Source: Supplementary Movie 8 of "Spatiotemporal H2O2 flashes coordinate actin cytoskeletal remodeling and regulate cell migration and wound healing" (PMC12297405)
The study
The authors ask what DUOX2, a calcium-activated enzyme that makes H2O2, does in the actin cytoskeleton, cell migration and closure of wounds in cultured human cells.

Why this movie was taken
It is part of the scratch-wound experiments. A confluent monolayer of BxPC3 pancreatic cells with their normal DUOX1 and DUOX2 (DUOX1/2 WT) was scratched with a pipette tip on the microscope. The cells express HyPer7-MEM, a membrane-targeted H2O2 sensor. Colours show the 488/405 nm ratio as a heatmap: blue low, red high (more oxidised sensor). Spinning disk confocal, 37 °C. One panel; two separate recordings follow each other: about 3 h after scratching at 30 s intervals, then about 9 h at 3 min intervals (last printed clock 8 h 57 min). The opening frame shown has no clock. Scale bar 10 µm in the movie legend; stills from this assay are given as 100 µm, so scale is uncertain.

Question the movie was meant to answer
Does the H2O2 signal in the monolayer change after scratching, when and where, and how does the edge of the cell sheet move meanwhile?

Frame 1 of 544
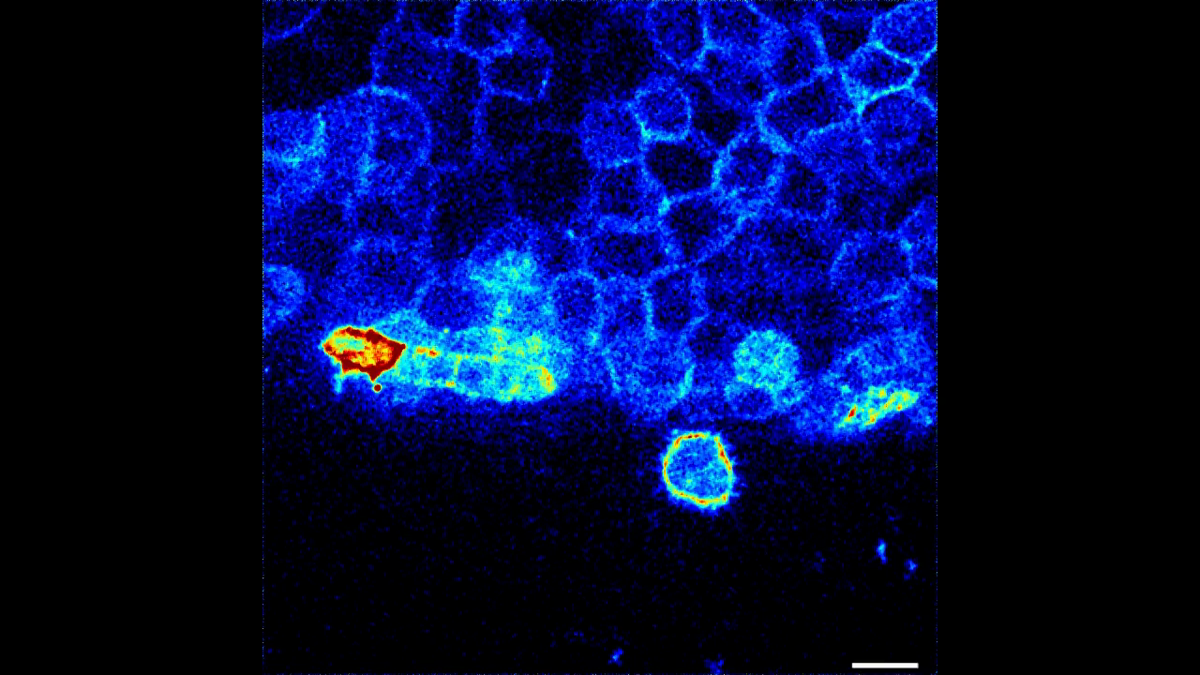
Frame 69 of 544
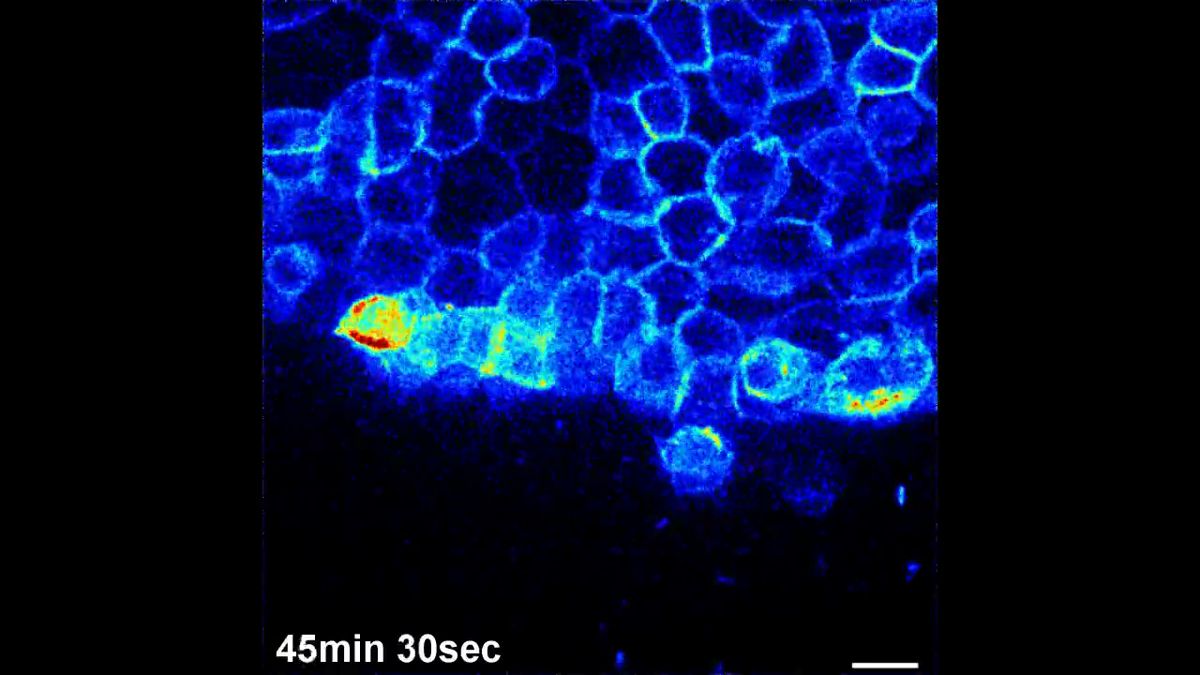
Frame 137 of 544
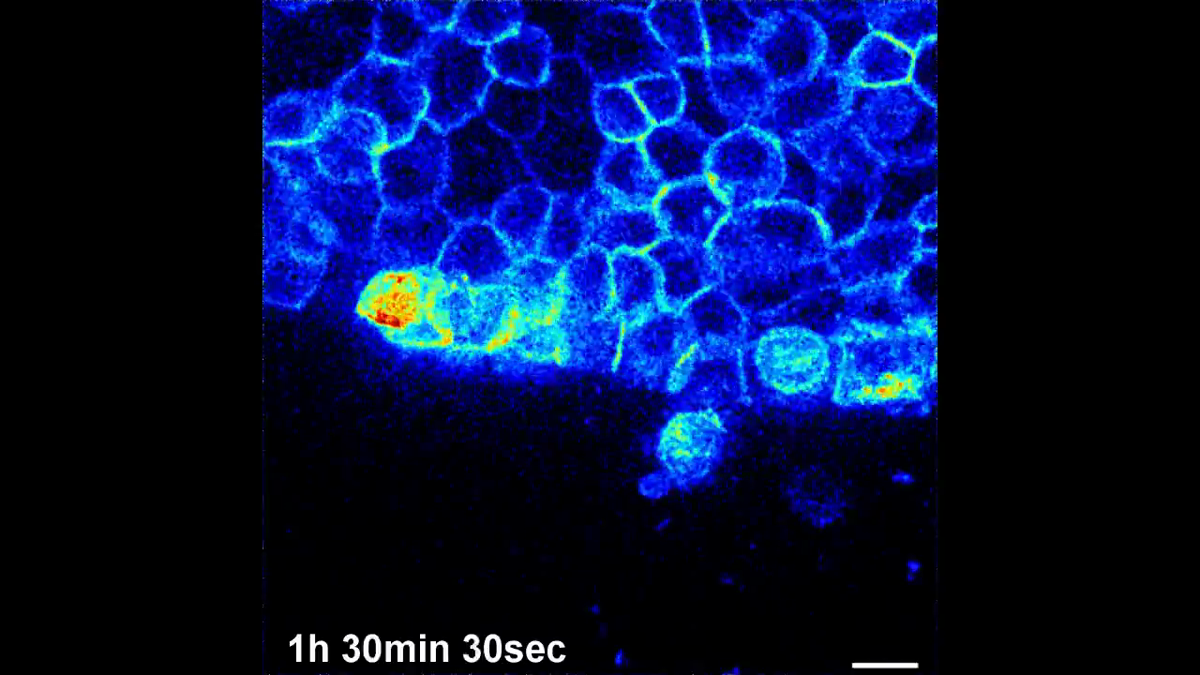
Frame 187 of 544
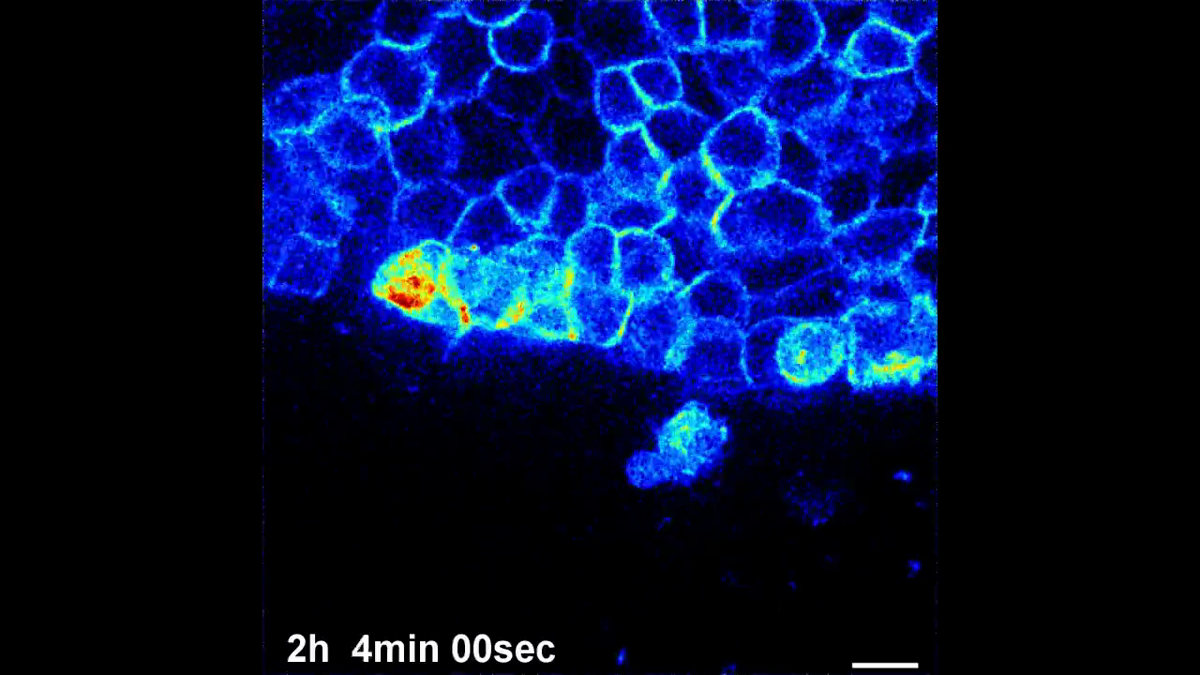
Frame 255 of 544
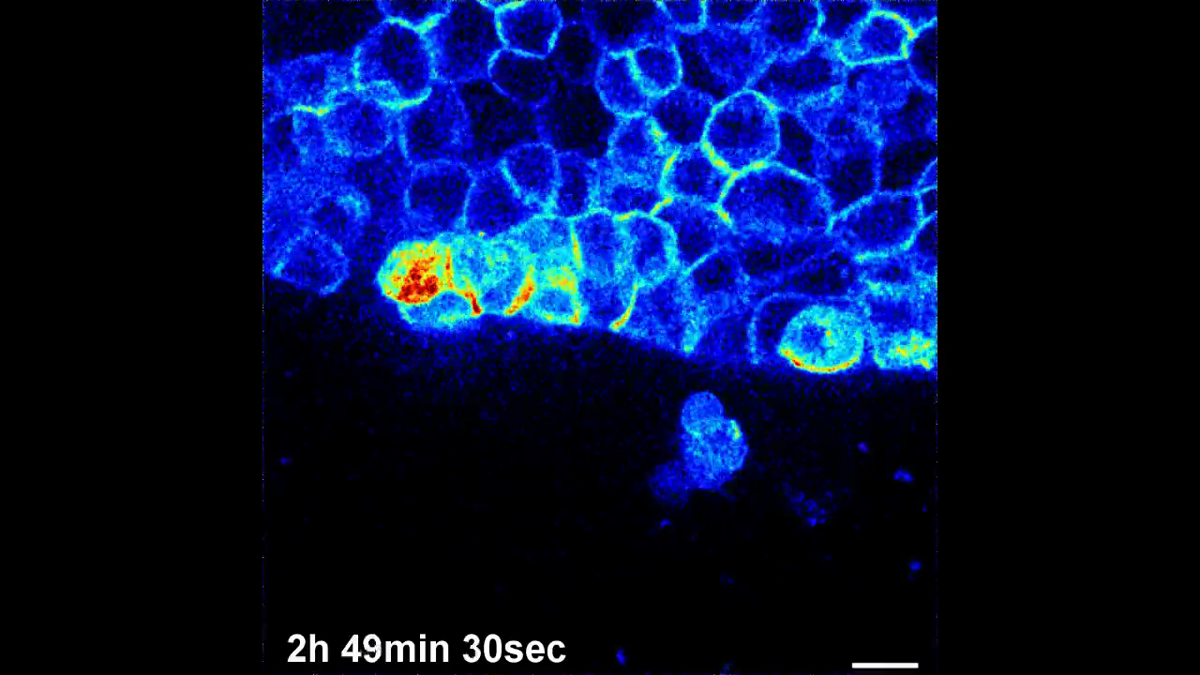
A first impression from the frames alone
Delayed, hours-long recoil that looks like active dewetting rather than elastic release. Seen: both sheets move little for the first 15-20 min of their clocks, then draw back for hours, and deeper rows move at least as far as the edge. Established: passive elastic recoil after a cut is normally fastest at once and decays within minutes. Inference: a delayed pull carried by deep tissue suggests contractility that builds up after the scratch, or adhesion that weakens, as in active dewetting of epithelial islands. The companion movie's knockout gap narrows without widening, so DUOX may contribute.

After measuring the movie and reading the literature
Wounded cell sheet retreats late, far back
In three of three wild-type fields followed for hours after a scratch, cells well behind the wound edge mostly stayed put at first and then slid away from the wound for hours; two other scratches filmed live show that the instant elastic spring-back is tiny and confined to the edge.

Not tested here: myosin, adhesion, traction, thickness, or one field followed from live scratch through the retreat. The cause of the motion is therefore open.

What is seen is a late, slow retreat of tissue in 3 of 3 wild-type fields followed for hours. Debris on the glass stays put, so it is not the stage. In the 9 h recording tracked cells move about 3 px in 11 min, then about 1 px/min until nearly 4 h, and reverse. In the 3 h recording the left half starts before 32 min, the right half after about 50-60 min, with peak speed after 70 min. In brightfield wild type, tissue moves under 1 px before about 2 h and then both sides retreat. The margin outline is less clean: 3 of 7 segments in the 9 h recording and the leftmost in the 3 h recording drew back early.

The claim that deep rows move at least as far as the edge holds in 2 of 4 margins. In the 9 h recording and on the right of Movie 7 deep tissue moves as far or farther; in the 3 h recording and on the left of Movie 7 it moves about half as far.

Is it elastic release? Movie 9 catches two scratches live. Both show a recoil of about 2-3 px, roughly 4-6 um by the stated bar, mostly within 5-10 s and fading by 100-150 px. A coarser measure on two tiles gave up to 6.5 px at one edge, and the outermost cells matched poorly. Even so, it is small, local and immediate, unlike the slow retreat, though in different fields.

The single knockout field shows no deep retreat. Knockout plus Yoda1 shows only 5-8 px away from the wound on the left over about 9 h. The wild-type edge was more damaged than the knockout edge, so the pair is not matched.

The paper already reports the main event: an hours-long retraction wave, lost without DUOX or with calcium, NOX, FER and PIEZO1-channel inhibition (Figs 6, 7, Supp Fig 6), drawn at 1-9 h. Holt et al. described delayed PIEZO1-linked local retraction of keratinocyte margins. What remains is modest: a finer lag, movement deep in the sheet, and its contrast with a measured elastic recoil. Active dewetting stays one inference among several, beside slow relaxation of stored tension, edge-driven retraction and collective migration. Myosin or ROCK inhibition, stress microscopy, and depth-resolved tracking in replicate, injury-matched wounds would decide.

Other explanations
Slow viscoelastic or adhesion-limited relaxation of tension already present (about 20%): gives lag, acceleration and deep movement, and knockout sheets might merely store less tension. Not excluded by kinematics; needs stress microscopy or myosin inhibition.

Injury or peeling by the scratch as main cause (about 5%): the Movie 7 WT edge is dark and damaged, the KO edge clean, so that pair (1 field each) is not matched. Recording 2 has a clean edge and retracts.

Passive elastic recoil as main cause (about 3%): predicts fastest motion at once; 3 of 3 fields show the opposite for tracked tissue. The unfilmed pause between scratch and first frame could hide fast recoil but not produce later acceleration.

Stage or focus drift (<2%): debris fixed.

Within the active reading, edge-driven retraction that drags or compresses followers fits recording 1 and Movie 7 left (2 of 4 margins); deep-driven retraction, including collective inward migration, fits recording 2 and Movie 7 right (2 of 4). The data do not choose.

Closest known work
PMC12297405 (source, opened): the same retraction and its DUOX/PIEZO1/FER dependence, from edge speed and wound width. Left as new: depth profile, finer lag, elastic-recoil comparison.

PMC8577841 (Holt et al., eLife 2021; passages opened), nearest independent paper opened: PIEZO1 enrichment at parts of a keratinocyte scratch margin a few hours after wounding causes retraction. Same: delayed active retraction after scratch. Differs: local stretches of margin; no movement of deep tissue in the passages read.

Seen only as search abstracts, not opened: PMC9616804 (Piezo as brake on Drosophila wound closure), PMC8786814 (traction against contractility in epithelial wetting theory), PMC5241865 (contractility and monolayer integrity), PMC8064576 (endothelial scratch).

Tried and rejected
Two tracking scripts returned no output and were replaced by lighter ones. The recording 1 edge outline caught background and a loose cell; the stricter version hit its row cap in most segments, so cell tracking and kymographs carry the claim. Texture-based gap width failed when the KO gap closed; kymographs and flow replaced it. Pooling all depths let tracks leave the frame; slopes were refitted with in-frame tracks only. Coarse recoil tiles were replaced by finer ones; both are reported. Micrometre scale for Movie 8 was not used: both recordings carry a 64 px bar though cells differ about two-fold by eye. Movie 7 distances in um would assume the ~19 px mark found is the 100 um bar.

